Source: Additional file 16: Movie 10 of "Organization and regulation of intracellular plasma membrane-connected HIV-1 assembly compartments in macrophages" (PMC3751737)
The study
The authors use membrane dyes, fluorescent probes and live imaging to study intracellular plasma membrane-connected compartments (IPMCs), where HIV-1 assembles in human monocyte-derived macrophages, and test what the actin cytoskeleton does in their organization and in virus release.

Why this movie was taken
It is part of the actin tests. Primary human macrophages were nucleofected to express Gag-GFP (green, left panel; the HIV structural protein, used to mark IPMCs) and LifeAct-Ruby (red, right panel; labels actin). Both panels show the same field. About 24 hours later they were treated with 2 µM latrunculin A, which inhibits actin polymerization, and imaged live by spinning disc confocal microscopy. There is no untreated cell in this movie. The printed clock (h:min:s) runs from 0 to about 1 h 36 min over 287 frames, about 20 s per frame, although the paper states 6 frames per minute. Axis arrows: 14 µm.

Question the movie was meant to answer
During latrunculin treatment, do the distribution and movement of Gag-GFP and the actin label change, and if so how and when?

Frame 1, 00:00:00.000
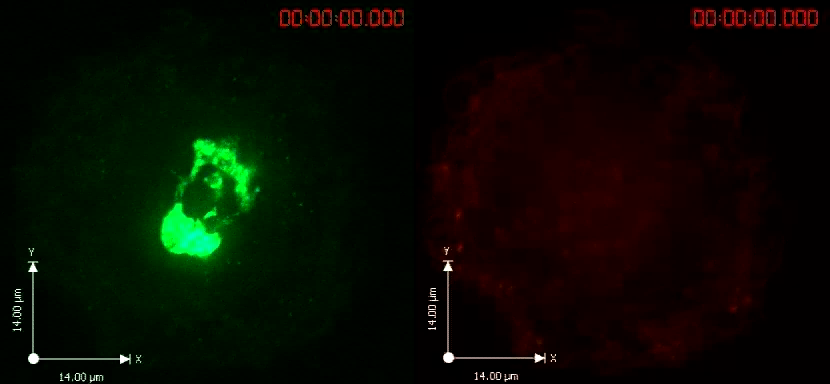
This macrophage is building HIV-1 Gag into a compact internal compartment, while its actin is spread across a much wider cell body. Gag is made in the cytosol, binds the inner leaflet of the plasma membrane and multimerizes into budding particles. In macrophages much of this takes place on IPMCs, deep, folded pockets of surface membrane that can stay connected to the outside. Other work links these pockets to a surrounding actin network, which may hold them together and in place. Latrunculin A sequesters actin monomers, so filaments that turn over cannot be replaced; the test is whether Gag compartments then shift, disperse or move differently.

At clock zero, Gag-GFP is gathered near the cell centre, in a dense lobe about 8 µm across and a clumpier arc that together surround a Gag-poor region, perhaps the nucleus or a vacuole. Only faint specks lie elsewhere, so little Gag has visibly accumulated at the outer surface. The dense lobe is too bright to resolve its folds. LifeAct-Ruby is weak and diffuse over a cell nearly 50 µm wide, with small foci near the margin, possibly podosomes or ruffles. No distinct actin coat shows around the Gag. The cell is still widely spread, but the exact moment of drug addition is not marked, so this may not be a true untreated baseline.

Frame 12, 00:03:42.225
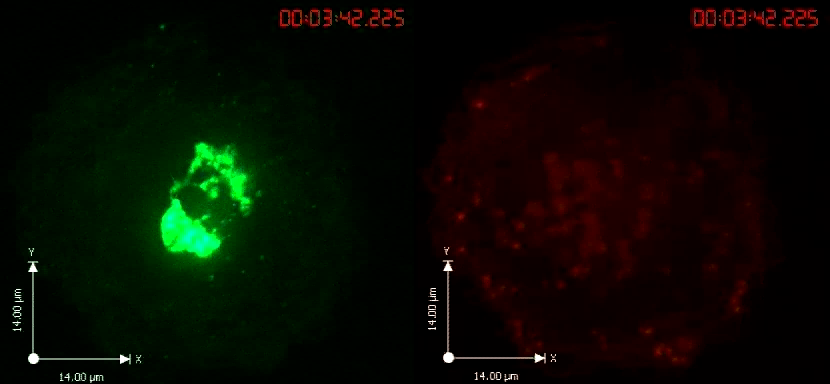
The macrophage keeps its Gag compartment in place through these first minutes. The dense lobe and the clumpier arc stay in the same positions on either side of the Gag-poor region, and only the thin Gag strands between them vary slightly. That fits a membrane system that is still held together, with no sign yet of dispersal.

LifeAct now marks many foci of about 1 µm beneath the cell centre as well as at the margin, but this is not a steady build-up. The foci show near 2 min, are lost by 3 min and are back now, while fine Gag detail shifts too, so the focal plane is probably moving in and out of the cell's underside. The foci could be ventral podosomes, whose actin cores turn over quickly, or actin clumps forming under latrunculin; their shape alone cannot decide. Either way, LifeAct-positive structures persist and the cell remains fully spread, so any drug effect is not yet evident.

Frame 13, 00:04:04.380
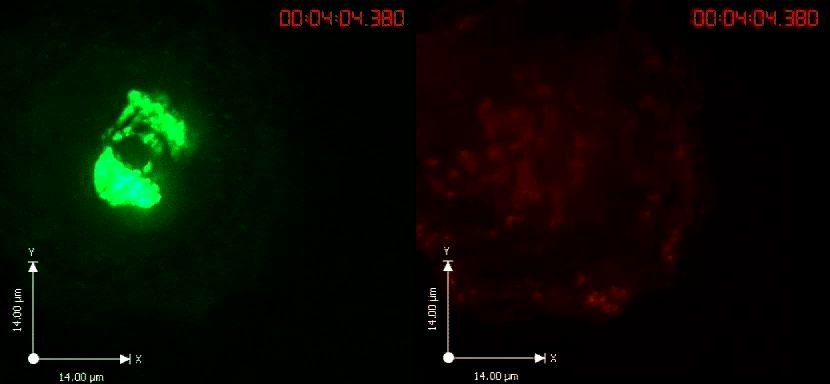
The macrophage has not crawled or rearranged here. The Gag compartment, the ventral LifeAct foci and the marginal actin cluster have all moved by the same distance in the same direction, about 12 µm within 22 s. That is far too fast and too uniform for macrophage migration or for transport of one compartment, so the dish or stage moved, and part of the cell margin is now out of view.

Relative to the cell, Gag stays where it was: the dense lobe keeps its outline and the arc still faces it across the Gag-poor region. The strands beside that region look fuller and the outlying specks are gone, most likely because the focal plane shifted too. The LifeAct foci and marginal cluster persist, so actin shows no clear loss.

The jolt could be the latrunculin being added, which would make the earlier frames a pre-drug baseline, but nothing in the frames confirms this.

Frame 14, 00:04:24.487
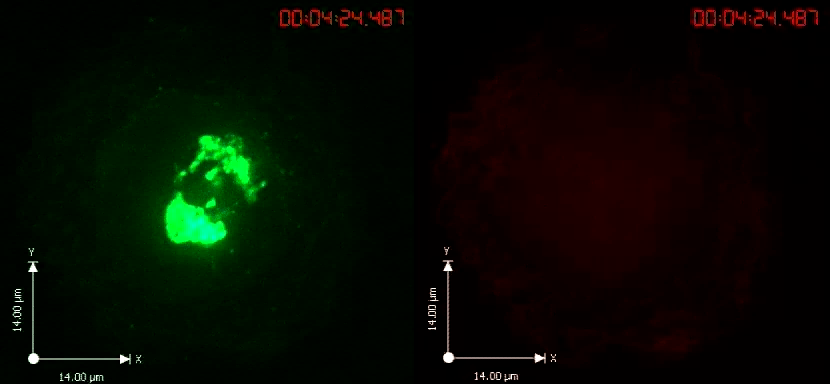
The macrophage is still fully spread, close to 47 µm across, and its Gag compartment remains one central assembly. The whole cell has shifted back by about 12 µm, undoing the earlier displacement, so this is again the dish or stage moving rather than migration. Within the compartment, the dense lobe keeps its shape and still faces the arc, although the strands between them are sparser and a short Gag spur now extends from the arc's end.

The ventral LifeAct foci and the bright marginal cluster have faded to a weak haze across the cell. Latrunculin can disassemble fast-turning-over actin such as podosome cores within minutes, but I would not call this the drug yet. The foci vanished and came back once before, between 2 and 4 min, so the focal plane has probably moved up from the cell's underside. If the foci stay away once that plane is regained, real actin loss becomes the better explanation.

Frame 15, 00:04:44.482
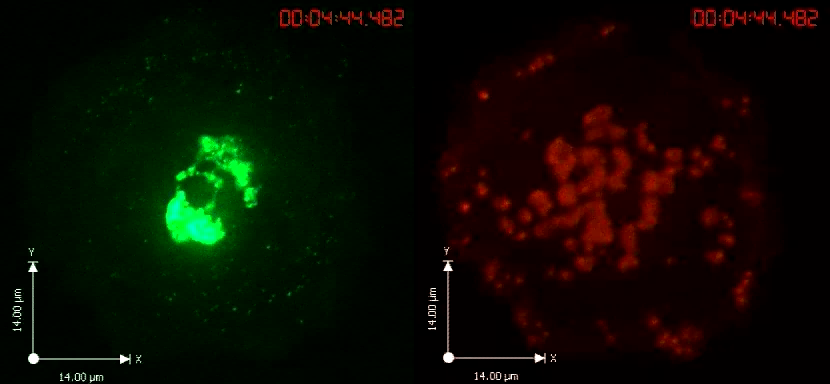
The macrophage has not lost its actin foci. LifeAct-positive structures are back across the underside and margin within 20 s, including the same marginal cluster, so the fade was mostly a focus change rather than drug-driven disassembly.

The focal plane now seems closest to the underside so far, because small Gag specks appear over much of the cell at about twice their earlier number, and the foci are at their brightest. At this level the actin looks coarser: beneath the cell centre many foci are joined into patches, chains and a ring-like clump 2 to 4 µm across, while most near the margin remain about 1 µm dots. Crowded podosomes seen in better focus would explain this; latrunculin collapsing podosome-type actin into aggregates is possible, and continued coarsening at the same plane would favour it.

The specks are probably small Gag assemblies at or near the ventral membrane. The main Gag compartment holds its position and does not follow the actin pattern; its strands look fuller, within the range of earlier focus changes.

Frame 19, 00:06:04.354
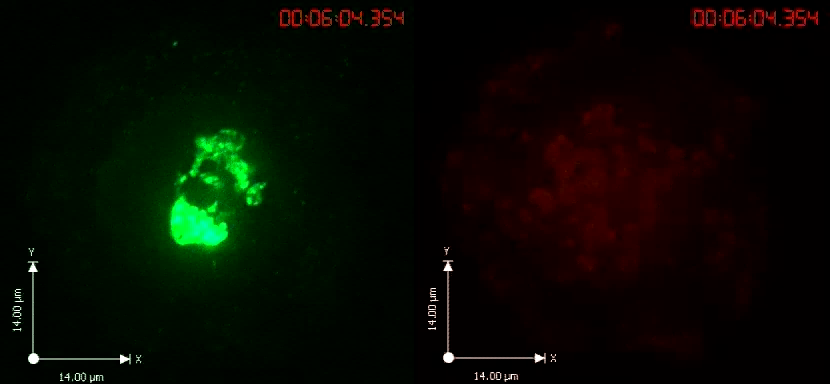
The macrophage's ventral actin is probably still standing. The LifeAct patches under the cell centre kept the same positions and outlines for the next minute while dimming gradually, then dropped to a blurred ghost of the same pattern within the last 20 s. Disassembly should break up or shrink individual patches, but here patches and marginal foci faded together, along with most of the scattered Gag specks, so the focal plane has most likely moved up from the underside. The slower dimming before that could be drift, bleaching or some early filament loss. The patches did not coarsen further, which weakens the idea of progressive latrunculin-driven collapse.

The Gag compartment remains one central assembly. The arc now shows small ring-like contours at its ends, and the Gag-poor regions between arc and lobe look different. Gag lining the walls of membrane pockets, cut at a higher level, would explain this without remodelling. The vanished specks probably sit near the ventral membrane.

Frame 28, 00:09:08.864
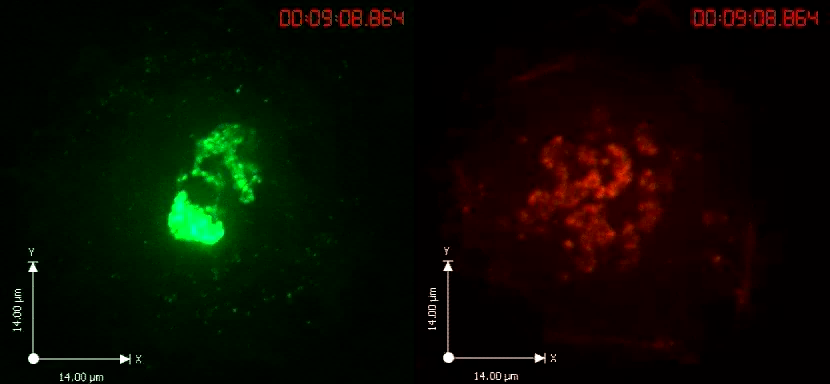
The macrophage still has abundant filamentous actin on its underside nine minutes in. LifeAct patches disappeared into haze twice, then returned within about 20 s each time in largely the same layout, now sharply and brightly. Reassembly would be unlikely to restore the same pattern, so this confirms that the earlier dimming was mostly focus, not disassembly.

Some actin loss is probably real, however, and it starts at the edge. The scattered Gag specks are about as numerous as at 4:44, so the plane is similarly low, yet strong LifeAct dots near the margin have fallen to about half, while the central foci stay as numerous and cover slightly less area. Thin, straight actin bundles are now in view at the margin. Latrunculin thinning out the peripheral podosomes first would fit; podosomes turning over or gathering centrally could contribute. Beneath the centre, foci of about 1 µm are packed into curved bands and clumps over a zone about 20 µm wide, including a C-shaped band that became clearer over the last minute.

The Gag compartment stays central, with its lobe and arc intact and only the small outlying spur gone.

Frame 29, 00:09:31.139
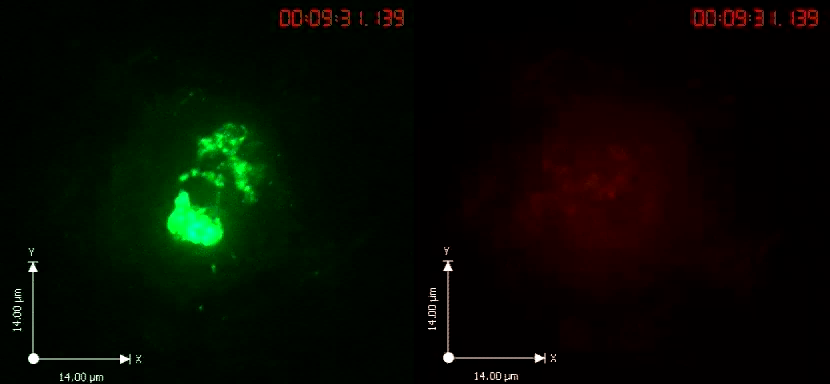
The macrophage has most likely kept its ventral actin, with the focal plane again rising off the underside. Within about 22 s the LifeAct bands drop to a faint haze, but traces of the same pattern, including part of the C-shaped band, remain in place. Most scattered Gag specks disappear at the same time, as in the earlier focus shifts. Latrunculin could remove fast-turning-over podosome cores, but one abrupt loss shared with ventral Gag does not require it; failure of the bands to return at the lower plane would.

The main Gag compartment remains in place. Its lobe and arc keep their positions, while a beaded strand now bounds one side of the Gag-poor region more clearly, probably pocket membrane cut at a different height. At this level LifeAct shows no distinct rim around either Gag mass, and its residual patches do not trace the arc. Any actin coat there is therefore too sparse or dim to detect, which does not rule one out.

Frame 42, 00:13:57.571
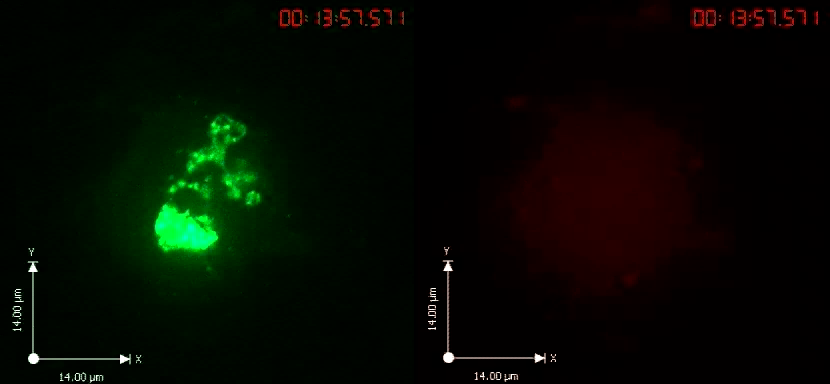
The macrophage is now losing its ventral actin. At 9:53 the LifeAct bands return once more, sharp and in the same layout, although strong marginal dots are down to about a quarter of those at 4:44. When the ventral Gag specks next return in number, at 12:57, the plane is nearly as low, yet only one LifeAct clump about 6 µm across remains of a central zone more than 20 µm wide, with straight bundles at the margin. Focus alone does not explain this, and the same remnant shows faintly from 11.5 min. Latrunculin stopping filament replacement in fast-turning-over podosomes is the likely cause. A bright LifeAct arc also appears along one part of the margin from about 12 min, either gathered residual actin or thickened cytoplasm.

The Gag compartment is slowly changing shape over the same minutes. The arc's far end opens into a ring roughly 4 µm across, probably Gag lining a swollen or better exposed membrane pocket. The arc's side branch becomes more separate, and the dense lobe loses its pointed extension, flattening and shifting 1 to 2 µm away from the arc. The compartment loosens without dispersing; weakened actin support could allow this, although ordinary pocket movement could too.

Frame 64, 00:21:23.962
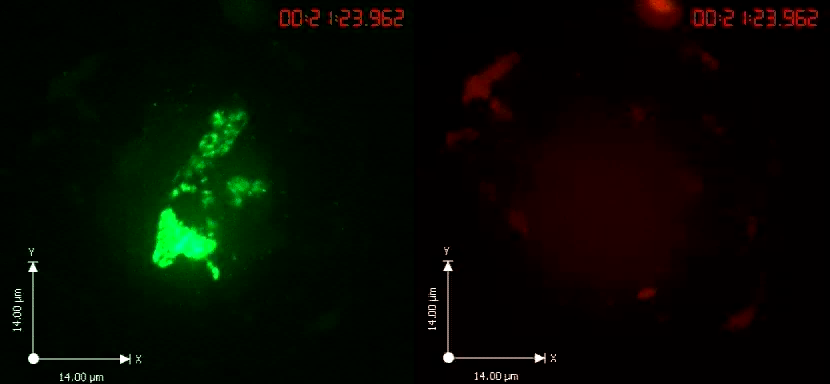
The macrophage has lost its ventral podosome-like actin. Many ventral Gag specks are in view at 17:20 and again at 19:22, as many as when the LifeAct bands were sharp, so the plane is low; beneath the centre LifeAct now shows only smooth haze, without even the clump left at 13 min. That makes real filament loss the best explanation.

At the margin, LifeAct-positive patches gather instead, first along one arc and then on other flanks from about 16 min, some several micrometres long. Residual actin aggregates, ruffles or thick folds could explain them; faint Gag in some favours locally thick cytoplasm or membrane.

The Gag compartment keeps loosening into separate pieces without dispersing. By about 15 min the side branch has detached visibly from the arc, and it stays apart by about 3 µm while the arc straightens into a rod; the whole assembly lengthens from about 21 to 25 µm. The dense lobe gradually becomes a wedge. A Gag piece beside it brightens from about 17.5 min, then looks joined to it as a short tail; whether it grew, moved or came into focus is unclear. Weakened actin support could let linked membrane pockets shift apart, although thin connections may simply be out of plane.

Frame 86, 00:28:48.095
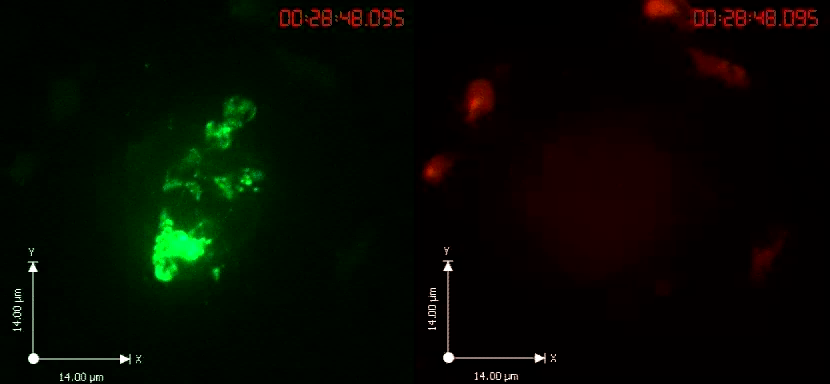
The macrophage's Gag compartment is separating into rounder, more distinct units while remaining central. The assembly now spans about 28 µm. The rod-like arc breaks up: its far end holds a ring about 4 µm across despite focus changes, and the Gag between it and the rest thins. A second ring bulges from the dense lobe from about 24 min, the lobe's tail separates and shrinks, and the side branch divides into a diffuse piece and a cluster of bright puncta. Reduced actin support probably lets linked membrane pockets round up and part, though thin connections could persist unseen.

The ventral actin bands stay lost. Near 25 min scattered Gag specks reappear, showing a low plane, yet LifeAct shows only ragged marginal patches. Some of these then become ovals 4 to 6 µm long as the specks fade, with faint Gag at the same sites. Bleb-like cytoplasmic lobes that rise above the thin margin at a weakened cortex are likelier than pure actin aggregates, but either is possible.

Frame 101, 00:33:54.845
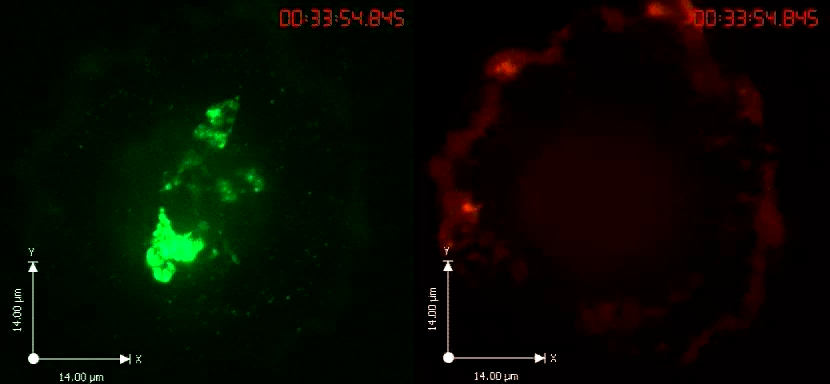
The macrophage is remodelling its periphery while staying spread, about 50 µm across. Its separate LifeAct ovals become joined by thin bridges into a beaded, nearly continuous rim, while no ventral bands return beneath the centre. Part of this is focus: the first bridges appear within about 40 s, just as many ventral Gag specks come into view at 30 min, and several thin out again near 32.5 min as the specks fade. The ovals are therefore probably taller lobes linked by thin, low margin. Part is real, because on one flank the lobes lengthen and stay joined even when the specks thin out, and the rim is fuller at 34 min than at 30 min although the specks are fewer. Latrunculin probably removed the fast-turning-over ventral actin and left residual filaments, or thickened cytoplasm holding LifeAct, at the edge. Brief bright streaks and foci in the rim look more like actin aggregates.

The Gag compartment stays central and in pieces. The ring at the arc's far end closes into a compact wedge, the dense lobe gains rounded bulges, and the detached piece beside it brightens, then thins. The pockets keep changing shape locally, with no mass dispersal.

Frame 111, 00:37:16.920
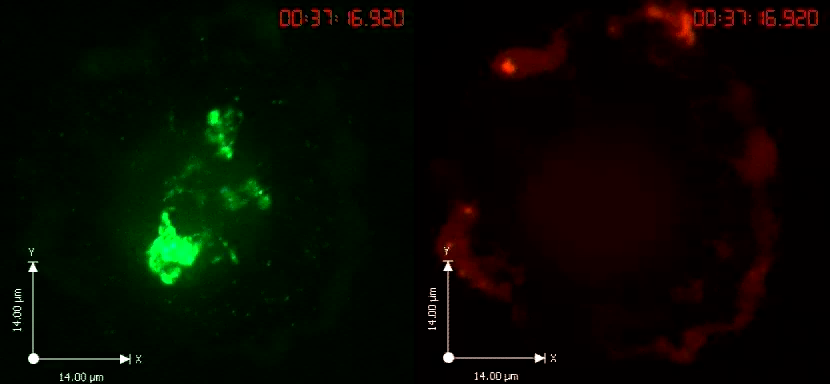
The macrophage's peripheral rim is not a continuous actin belt. By 34:54 it breaks into isolated LifeAct ovals as most scattered Gag specks vanish, and much of it rejoins by 37:16 as some specks return. The ovals are therefore probably taller lobes, joined by thin low bridges that drop out when focus rises.

Some change is real. The upper part of one flank stays empty on return, while a neighbouring arm and the far rim fill in. On the opposite flank, one swelling thins as another forms about 10 µm along the margin. Faint Gag in several ovals again suggests thick cytoplasm shifting beneath a weakened cortex, whereas the sharp LifeAct spot that persists in one is more likely residual aggregated actin.

The Gag pieces remain central and apart. The far piece becomes foamy, then narrows beside a compact bright spot, and the side branch briefly shows a small ring. Some of this is focus, but the pockets probably keep changing shape locally.

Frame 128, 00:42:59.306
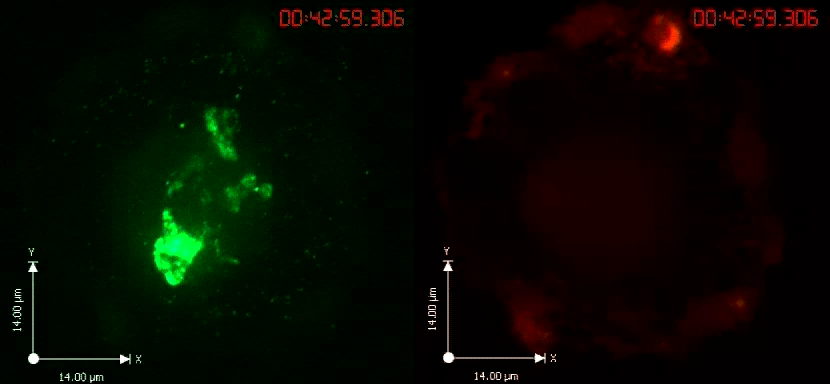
The macrophage is moving thick cytoplasm along its weakened edge rather than withdrawing it. One LifeAct-filled lobe slides more than 10 µm around the margin in under six minutes. Its shift continues at both higher and lower focus, so focus cannot explain it. A sharp LifeAct spot in that lobe stays put from about 38 to 41 min as the bulk passes it, supporting anchored actin aggregates within mobile cytoplasm. Pressure flow beneath a poorly supported cortex is my guess. Another flank's oval stays put, then dims. A bright hooked band curls into a crescent around a dark centre by 41 min, perhaps actin around a fold or vacuole.

Many scattered Gag specks return by 42 to 43 min, indicating a low plane, yet no ventral LifeAct bands reappear; this strengthens real loss of that actin.

The Gag compartment stays central and divided. Its dense lobe compacts into a wedge with small dark gaps, probably pocket lumens, while the far piece changes from foamy to elongated, partly with focus.

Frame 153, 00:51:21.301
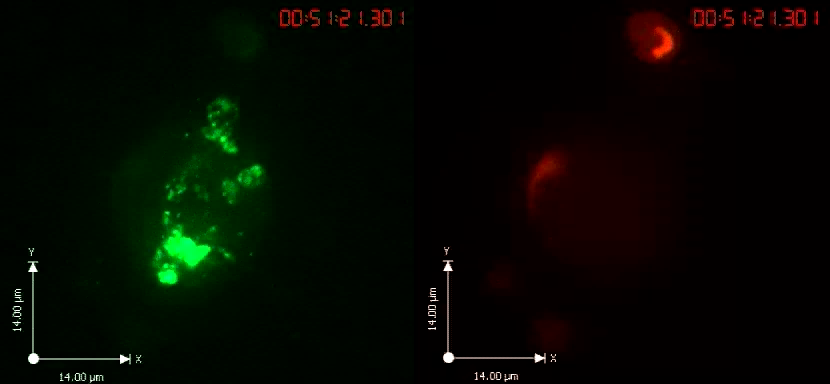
The macrophage's dense Gag lobe sheds a rounded pocket. By 44:19 a Gag-lined ring about 3 µm across bulges from its tip, and by 45:39 it is a cup set off by a thin gap. Scattered specks are still in view then, so a focus rise is an unlikely cause. It later looks like a compact ball, still close to the lobe. Smaller rings also show in the far piece and side branch, fitting linked pockets rounding up under weak actin support, although hidden connections could remain.

A new LifeAct crescent, about 9 µm long, forms along one side of the central cell body. It begins faintly by 45 min, before the specks and rim drop out near 46 min, and brightens at the higher plane; when the specks return briefly near 51 min it is still bright, so it is a real new structure. It lies outside the Gag pieces, so it is probably residual cortical actin gathering into a cap, not a compartment coat.

The marginal crescent now sits inside a round, LifeAct-filled lobe, and a second round lobe stands out on the opposite margin, then dims. Both fit bleb-like swellings and weaken the vacuole idea.

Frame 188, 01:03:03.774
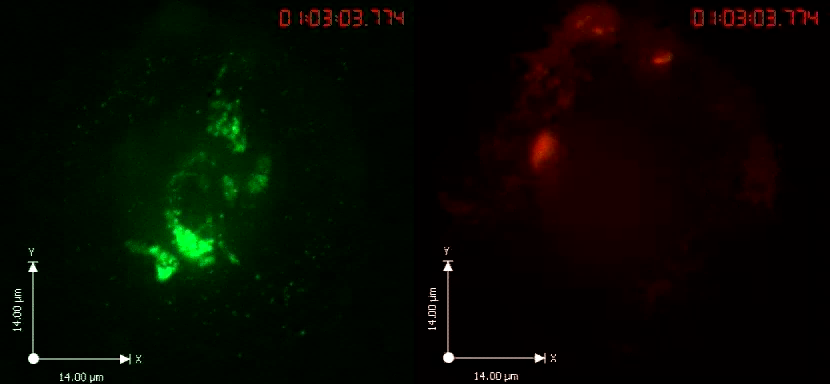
The macrophage is drawing its LifeAct-rich cap into a denser mass. The 9 µm crescent beside the central body loses its thin tail by about 55 min and becomes a patch about 6 µm long. Most of this happens before scattered Gag specks return, so a drop in focus did not cause it, and the patch persists at the lower plane. Residual filaments are probably being gathered by myosin or crosslinking, but a folding cortex is possible.

The round marginal lobe fades as the specks return from 59 min, leaving a short LifeAct bar, so it probably stands high above the substrate, consistent with a bleb. A ragged rim reappears at the lower level, showing the cell still spread nearly 50 µm, yet no central ventral bands return.

The shed Gag ball opens into a lobed piece with small dark gaps, starting before the focus drops, so it is probably a flexible pocket. The far piece loosens into puncta, partly with focus. Gag remains central, and the cap does not overlap its main masses.

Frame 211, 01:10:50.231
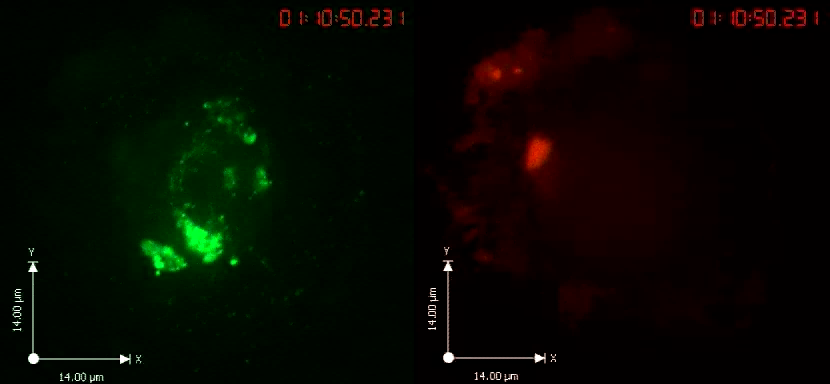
The macrophage's LifeAct-rich cap keeps concentrating while thick cytoplasm shifts at its edge. The cap stays about 5 µm long and nearly in place through small focus changes, but its peak signal rises by about a quarter while the haze of the cell body stays level. More filaments are therefore probably being added or packed into it, although better focus on the cap could contribute. It is probably a crosslinked remnant that latrunculin has not cleared.

On the cap's side of the cell, ragged LifeAct at the margin rounds by about 66 min into a lobe enclosing sharp foci, and its outer edge advances some 5 µm by 71 min. The foci may be aggregates carried along, though replacement is possible. The neighbouring short bar shrinks to a spot and disappears by 69 min; the ragged rim beside it returns then but the bar does not, so focus is an incomplete explanation.

The once-shed Gag piece fills into a wedge and separates more clearly from the dense lobe. The far Gag piece thins into a curved string of puncta with a compact end, partly with focus. Gag still surrounds the same central Gag-poor region, so its pockets change locally without dispersing.

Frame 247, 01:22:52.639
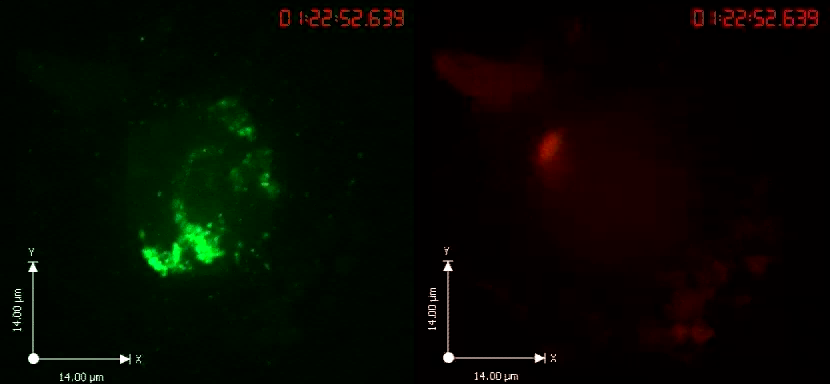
The macrophage is pushing a LifeAct-filled lobe outward while its remaining actin aggregates dwindle. The lobe's two sharp foci drop to one by about 72 min and are lost by 74 min with the ragged rim still in view, so focus alone is unlikely to explain it. A new focus then sits at the lobe's leading corner from about 75 to 79 min and fades by 81 min. Over this time the body stretches into a smooth tongue about 15 µm long, its tip advancing roughly 5 µm. Pressure-driven flow beneath a weakened cortex is likelier than actin-driven protrusion, because a single passing focus, not a filament-rich edge, marks the tip. The cap remains but narrows, dims by about a third and shifts 1 to 2 µm inward; the cell-body haze does not dim, so bleaching is unlikely, leaving slow filament loss or focus. Ragged LifeAct returns mainly on the flank opposite the cap, from shifting cytoplasm or a tilted focal plane.

The Gag wedge closes its gap with the dense lobe by about 75 min and hollows into a cup near 79 min. These pockets probably shift in and out of contact, perhaps still connected. Other Gag pieces become more punctate, but the assembly stays central.

